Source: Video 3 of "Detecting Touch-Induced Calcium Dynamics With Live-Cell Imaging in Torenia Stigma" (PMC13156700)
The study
The authors describe how to touch cut, living Torenia stigmas with a fine needle and film cytosolic calcium, either across a whole stigma lobe or in a single papilla cell. The two-lobed stigma of this plant closes after mechanical stimulation.

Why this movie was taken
It is the single-cell version of the test. The style and stigma are mounted on their side so that papilla cells at the lobe margin, which are less crowded there, can be seen. The plant expresses the calcium sensor GCaMP6f-NES from the UBIQUITIN 10 promoter (green, brighter when cytosolic calcium rises). By the protocol, a tungsten needle briefly touches the tip of one papilla cell and is quickly withdrawn. Single panel, fluorescence stereomicroscope, 488 nm excitation, stated magnification 50×. The printed clock runs from 00:00:00:00 to 00:01:03:05, probably hours:minutes:seconds:frames, so about 63 s; the format is not explained. The moment of touch and the frame interval are not stated. No scale bar is visible in the two frames supplied.

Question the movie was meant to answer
Does cytosolic calcium change when a single papilla cell is touched, and if so, where and when?

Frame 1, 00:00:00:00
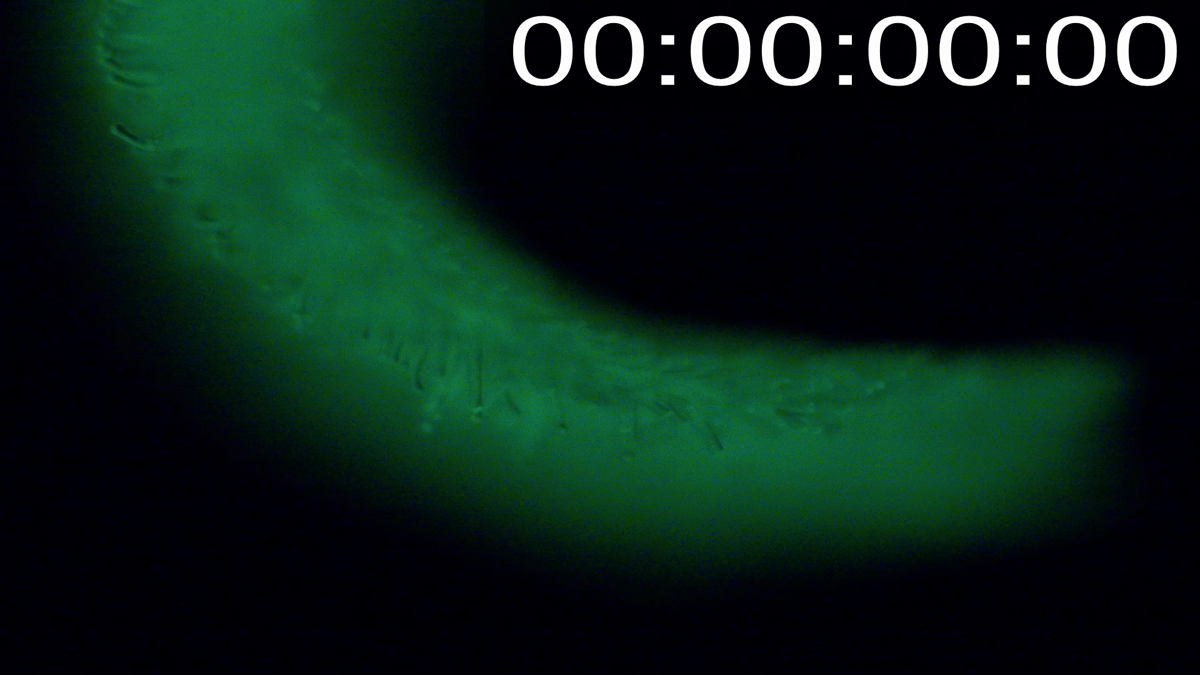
The stigma is at rest, with cytosolic calcium apparently near baseline. In Torenia it consists of two lobes that receive pollen and close after a mechanical stimulus. The papillae, single cells projecting from the lobe surface, are well placed to be the first cells touched by a visitor or pollen. In other plant cells, touch commonly opens calcium-permeable channels, so that calcium enters the cytosol from the wall space or internal stores, and pumps then remove it. A similar rise here could be an early step towards closure, but that link is a hypothesis. The experiment asks whether one touched papilla raises its own calcium, and whether the signal stays in that cell or reaches its neighbours.

GCaMP6f-NES, driven by the UBIQUITIN 10 promoter and kept largely out of nuclei, glows diffusely through the curved, side-mounted tissue. Papillae appear at its margin as fine, finger-like outlines, some separate enough to target individually. None is strikingly brighter than its neighbours; the faint spots at a few tips could be cytoplasm or refraction. No needle is visible, so this is probably the pre-touch reference. Much of the glow comes from out-of-focus tissue, so it cannot give each papilla's resting calcium level; a change over time will be more informative.

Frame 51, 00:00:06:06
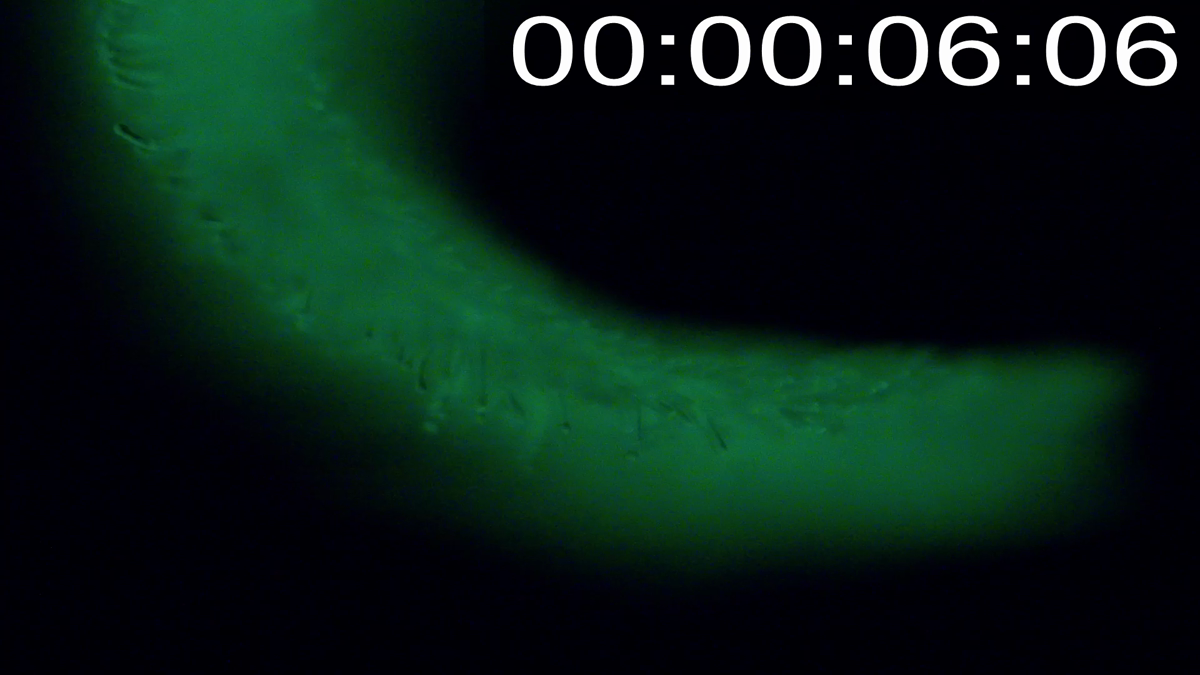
The papillae stay at their resting calcium level over these six seconds, with no lasting GCaMP6f-NES brightening in any one cell, its neighbours or the lobe behind them. The needle has probably begun its approach: from about 3 s, a shifting, out-of-focus shadow crosses the glow outside the papilla-bearing margin, with a faint glint beyond it. The dimming there is therefore best read as blocked light, not a fall in calcium.

No papilla visibly bends or is indented. The small displacement by the end is shared by the whole lobe, so it gives no sign of contact or closure. GCaMP6f generally responds within a fraction of a second, so a strong rise should already be visible if a papilla had been effectively stimulated, although a weak one could be lost in the out-of-focus glow. This stretch probably extends the pre-touch baseline, and suggests that neither illumination nor a nearby needle is enough to trigger an obvious response.

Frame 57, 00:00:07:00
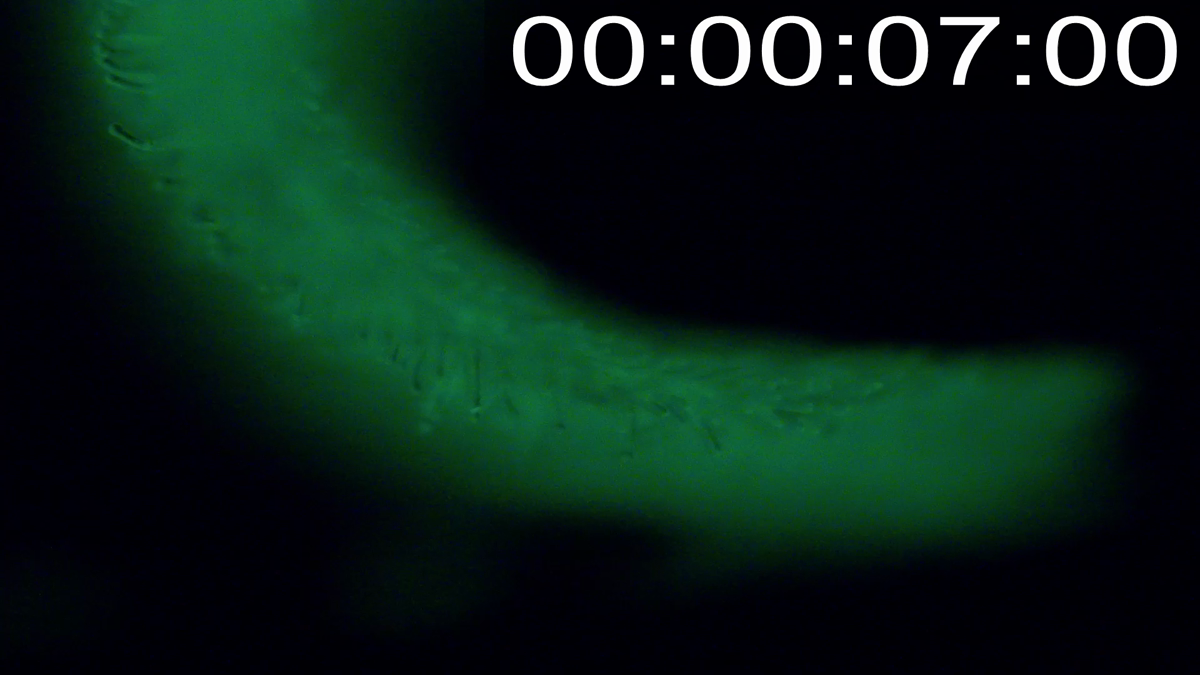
The papillae still hold their resting calcium level while the needle, probably, closes in on them. GCaMP6f-NES brightens in no single papilla, nor does any rise spread through the lobe. Meanwhile, a soft-edged shadow deepens along the outer side of the papilla-bearing margin, with a faint glow beyond it. It comes and goes before strengthening in the last quarter second, as expected of a moving, out-of-focus object blocking light rather than of cells lowering their calcium.

One long papilla near the middle of the margin stands out more sharply by the end, but its outline and base gain contrast without its interior brightening, so a slight change in focus or background glow explains this better than calcium entry. It remains straight, and the lobe shifts only slightly as a whole, giving no sign of touch or closure. If the clock counts 24 frames per second, this spans about 0.75 s, so contact in the final moments, or a weak response, could still be missed.

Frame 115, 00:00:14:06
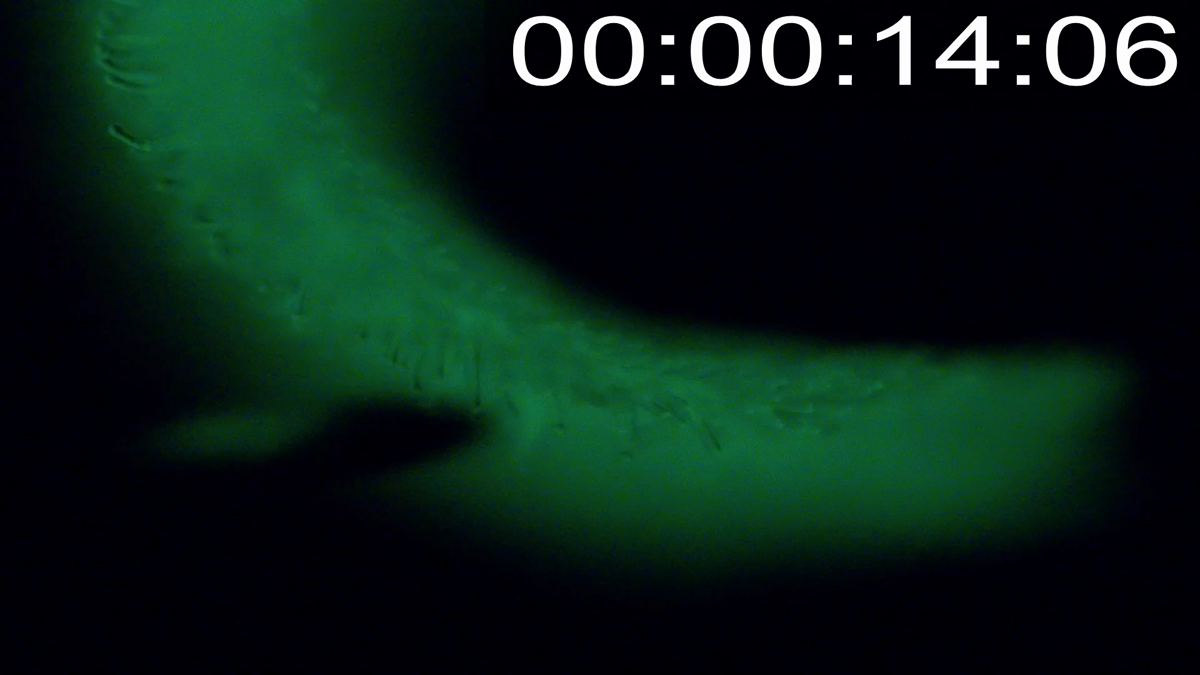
The papillae still show no clear calcium rise, although the needle now reaches the tip of one of them in projection. The dark, tapered object with a faintly glowing shaft confirms the earlier reading that the shadow was the needle; the shaft's glow is probably reflected light, not calcium. It nears the short papillae at about 11.9 s, backs off by 13 s, then returns to end at the tip of the long, isolated papilla near the middle of the margin, the likely target.

The first approach leaves no GCaMP6f-NES brightening in the papillae by 13 s, so the needle probably passed at another depth, or any contact was too weak to open enough calcium channels. At the end, the long papilla is still straight and its interior no brighter. Contact is therefore possible but unproven: the blurred needle hides nearby tips, and the slight glow just beyond it is too diffuse to assign to a cell. The lobe shows no closure.

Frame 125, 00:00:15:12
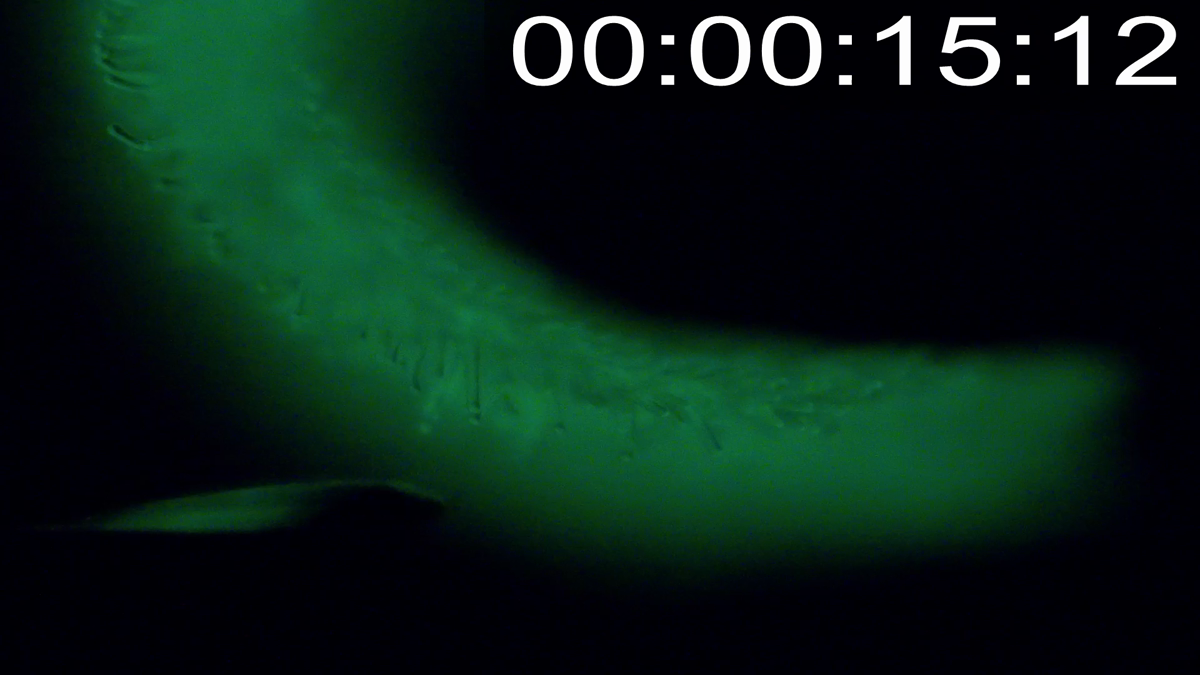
The papillae still show no calcium rise after this needle pass, although several tips were within its reach. As the needle withdraws at 15:12, it uncovers a slanting papilla beside the long, isolated one, with GCaMP6f-NES strongest towards its tip. The same cell, with the same bright tip, was already there at the start of the movie, and its brightness is back within a few per cent of that level. It stands out because it has been uncovered, not because calcium has entered.

The needle lingers over these tips until about 14:21, sharpens as it changes depth by 15:03, and is clear about a third of a second later. Contact cannot be seen while it hides them. If it did touch a papilla, the push was probably too weak or too brief to open enough calcium-permeable channels, since a cell responding strongly would still be bright when uncovered. The long papilla stays straight, and neither it nor the lobe behind gains signal or moves towards closure.

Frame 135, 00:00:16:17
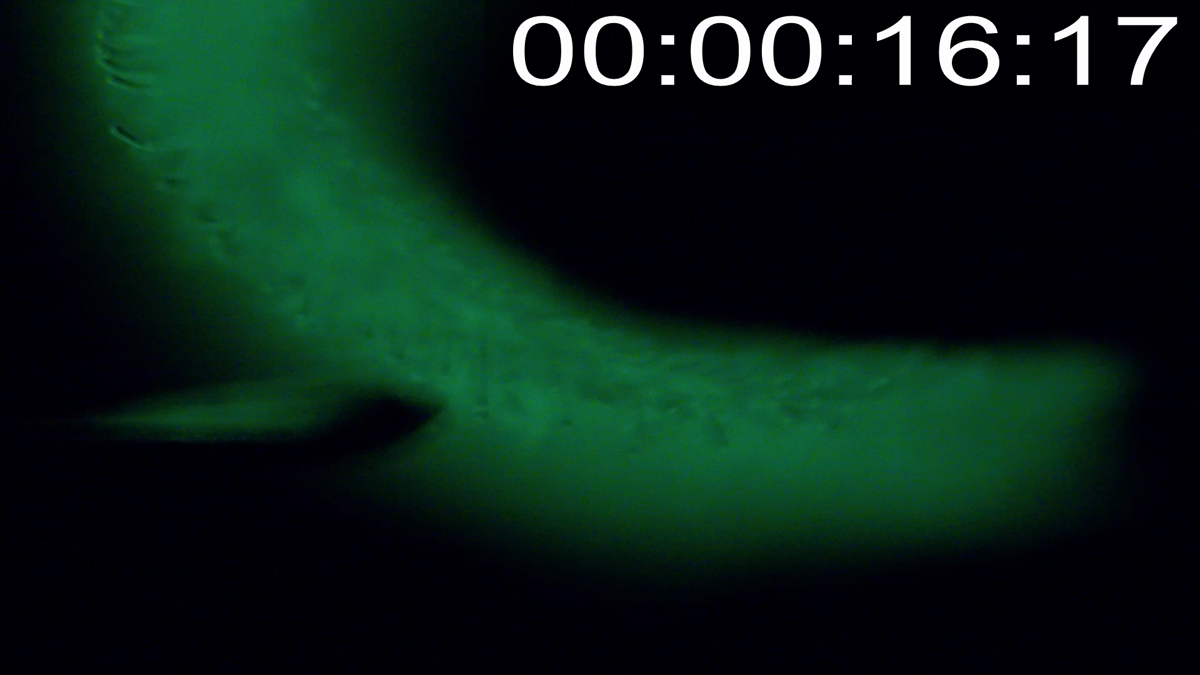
The needle probably makes real contact now, at the end of this second, while the papillae are still at resting calcium. Until 16:11 GCaMP6f-NES in the slanting papilla stays at its pre-touch level, so its bright tip is normal for this cell rather than a sustained rise. The needle hovers just outside the margin, then jumps in between 16:11 and 16:14 to cover the outer parts of the slanting papilla and the curved one beside it.

As it arrives, the lobe is pushed away from it by about 2 to 3% of its width. One end moves roughly twice as far as the other, and papillae far from the needle blur together. A tilt of this kind fits a mechanical push better than a shift of the stage, so the stimulus probably reaches the tissue beneath as well as the papilla tips. It is too sudden and too closely tied to the needle to be closure. The covered papillae cannot be read, and their disappearance is masking, not calcium recovery. Small brightness changes elsewhere in these blurred frames are too uncertain to call a response.

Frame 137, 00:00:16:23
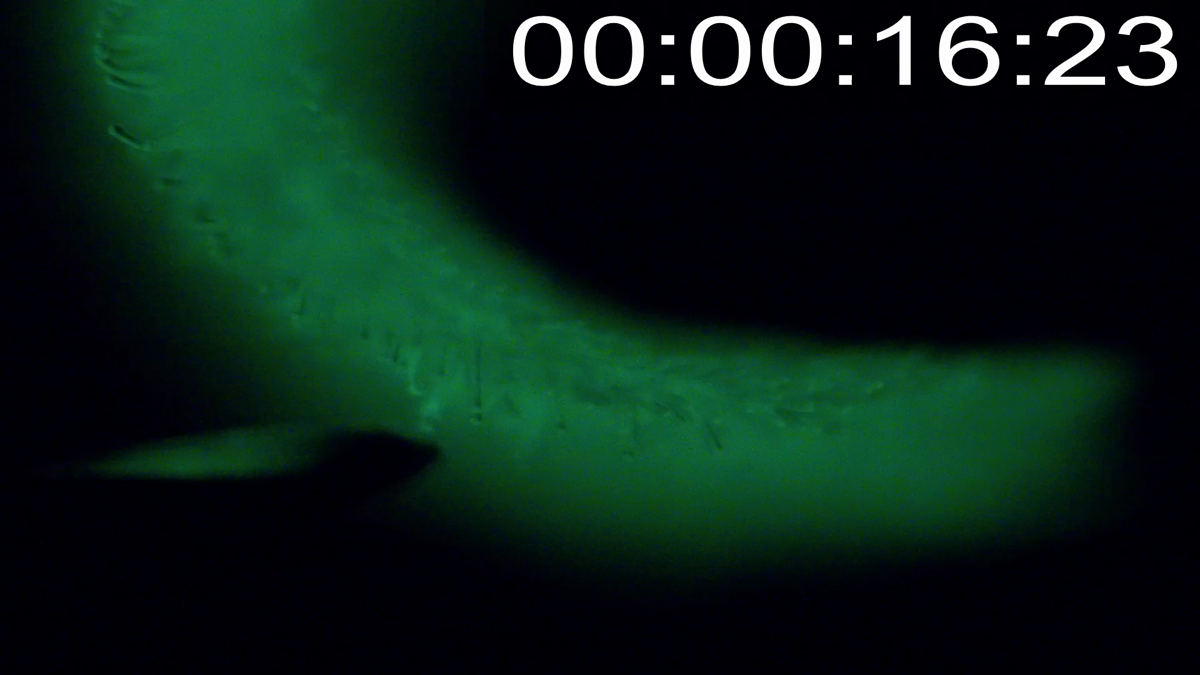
The touched papillae raise their cytosolic calcium within about a quarter second of the push, and so does a separate site across the lobe. At 16:20 a curved papilla at the edge of the needle brightens by nearly 10%, and by 16:23 GCaMP6f-NES there is about 20% above its pre-touch level. The slanting papilla beside it, partly uncovered as the needle draws back, is raised by a similar amount along its middle. These are two neighbouring cells already present at the start, so the second bright patch is not a displaced tip.

Meanwhile a small spot just inside the opposite, concave margin rises by about 6% at 16:20 and 10% at 16:23, while neighbouring lobe tissue changes by 2% or less. A faint line of raised signal links it with the touched papillae. The lobe springs back as the needle retreats, which supports contact. Touch-opened channels could explain the speed in the papillae. At the far site, strain from the push, a fast electrical signal, or a long touched cell reaching that far are all possible. Refocusing would hardly pick out these places alone, since the long papilla is back in focus without brightening.

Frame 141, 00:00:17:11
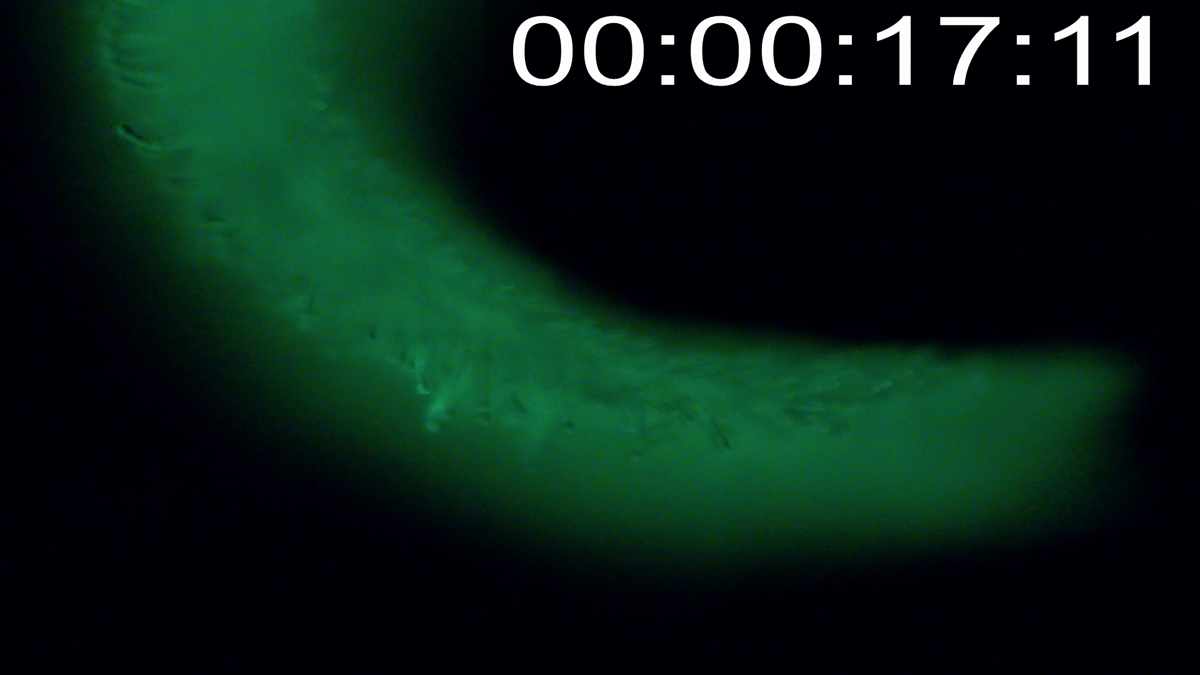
The two touched papillae keep their cytosolic calcium raised after the needle leaves. Once it is gone at 17:08, GCaMP6f-NES in the curved papilla holds at about 20% above its pre-touch level, and the slanting papilla beside it, now fully uncovered, reaches about 25% in its middle and nearly 20% at its tip. Light reflected from the needle therefore cannot explain the signal. The spot near the opposite margin also stays about 10% up, without yet spreading, so the response already has a part outside the papillae.

Persistence over half a second would fit calcium entry keeping pace with or outrunning removal by pumps; no cell has begun to recover. The long papilla blurs as the whole lobe slides sideways together, so this is a change of focus and stage or specimen position rather than bending or closure. That shift adds some uncertainty to the papillae, whose outlines sharpen at the same time, but less to the lobe spot, which has no fine outline to sharpen.

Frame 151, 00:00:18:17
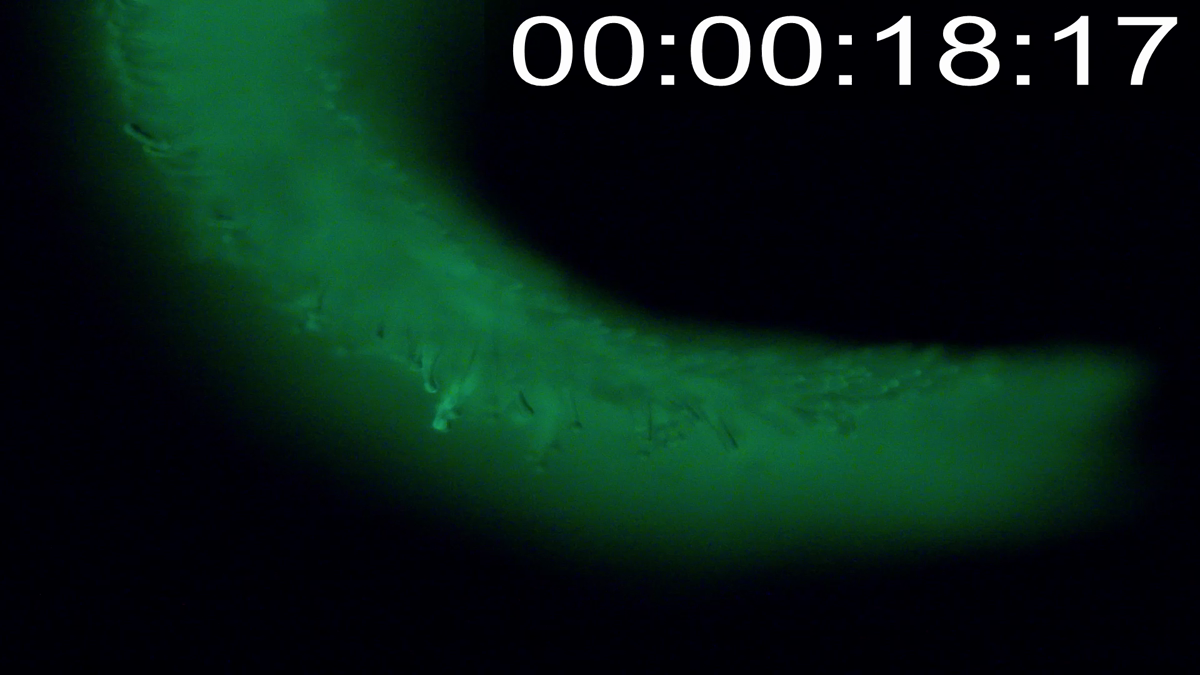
Calcium is still rising in the slanting papilla and now begins to spread through lobe tissue. GCaMP6f-NES at the slanting papilla's tip climbs from about 18% to 36% above its pre-touch level, mostly by 18:08, and then levels off. The curved papilla beside it holds at about 20%. A tip-weighted signal would fit calcium entering near the contact point faster than pumps remove it, but that is a guess.

The spot near the opposite margin grows from about 10% to 24% and lengthens along that margin, while tissue between it and the papillae starts to follow, at about 9%. Continued growth more than a second after the needle left suggests that calcium entry or release is being sustained, or passed to further cells, rather than simply following the push. The lobe slides sideways as one piece, by about 8% of its width since the needle drew back, and stops by about 18:02. Distant papillae sharpen with it, so refocusing probably contributes to the gain at the tips, but distant lobe tissue changes by only 2 to 4%. The two ends do not move relative to each other, so closure is not evident.

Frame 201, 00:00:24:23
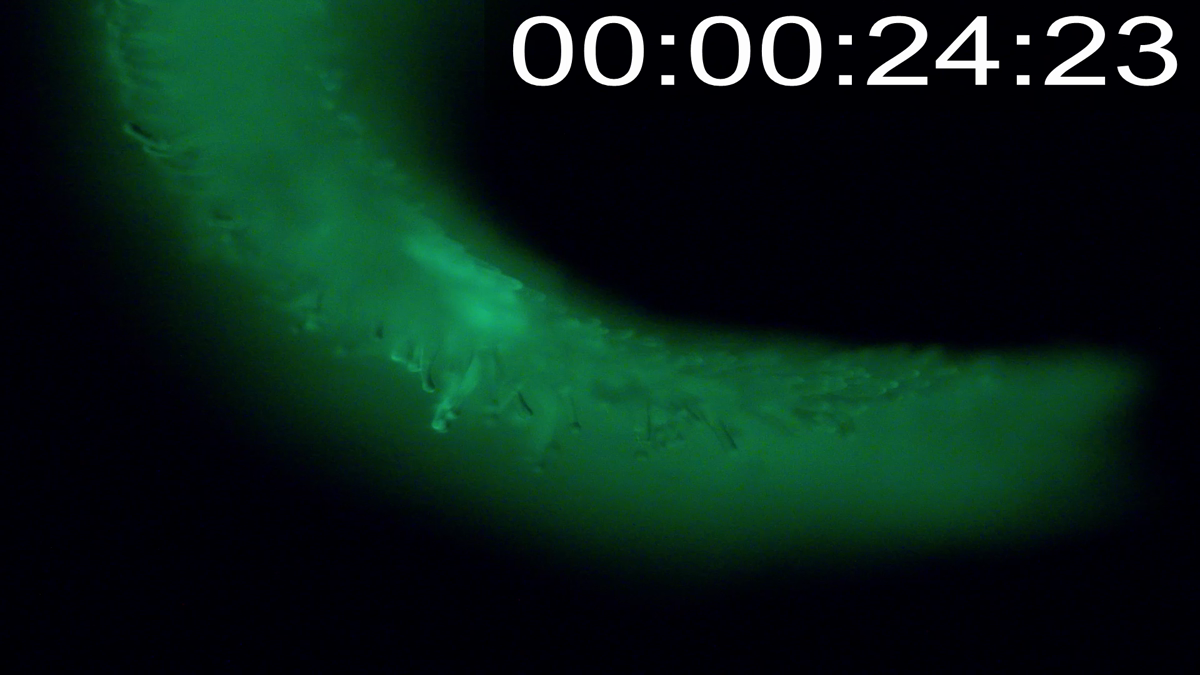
The calcium response grows in the lobe and spreads through neighbouring tissue until it outweighs the papilla signal. GCaMP6f-NES along the opposite margin climbs from about 12% to 53% above its pre-touch level, nearly levelling after 24 s. The compact patch between this margin and the touched papillae follows roughly half a second to a second behind and reaches about 53%, still rising at 24:23. Tissue between the patch and the papillae lags by a further two to three seconds, reaching about 36%. The signal therefore spreads in order from the far margin back towards the contact side and a short way along the lobe, as a graded front.

Such a sequence would fit cell-to-cell relay, through plasmodesmata, a wall signal or spreading excitation; the movie does not show which. Control tissue farther along changes by only a few per cent, so illumination or refocusing cannot explain it. The slanting papilla's tip peaks at about 36% near 23 s and then starts to fall, while short papillae near the curved one now rise by about 27%. The lobe keeps its shape, so closure is not evident.

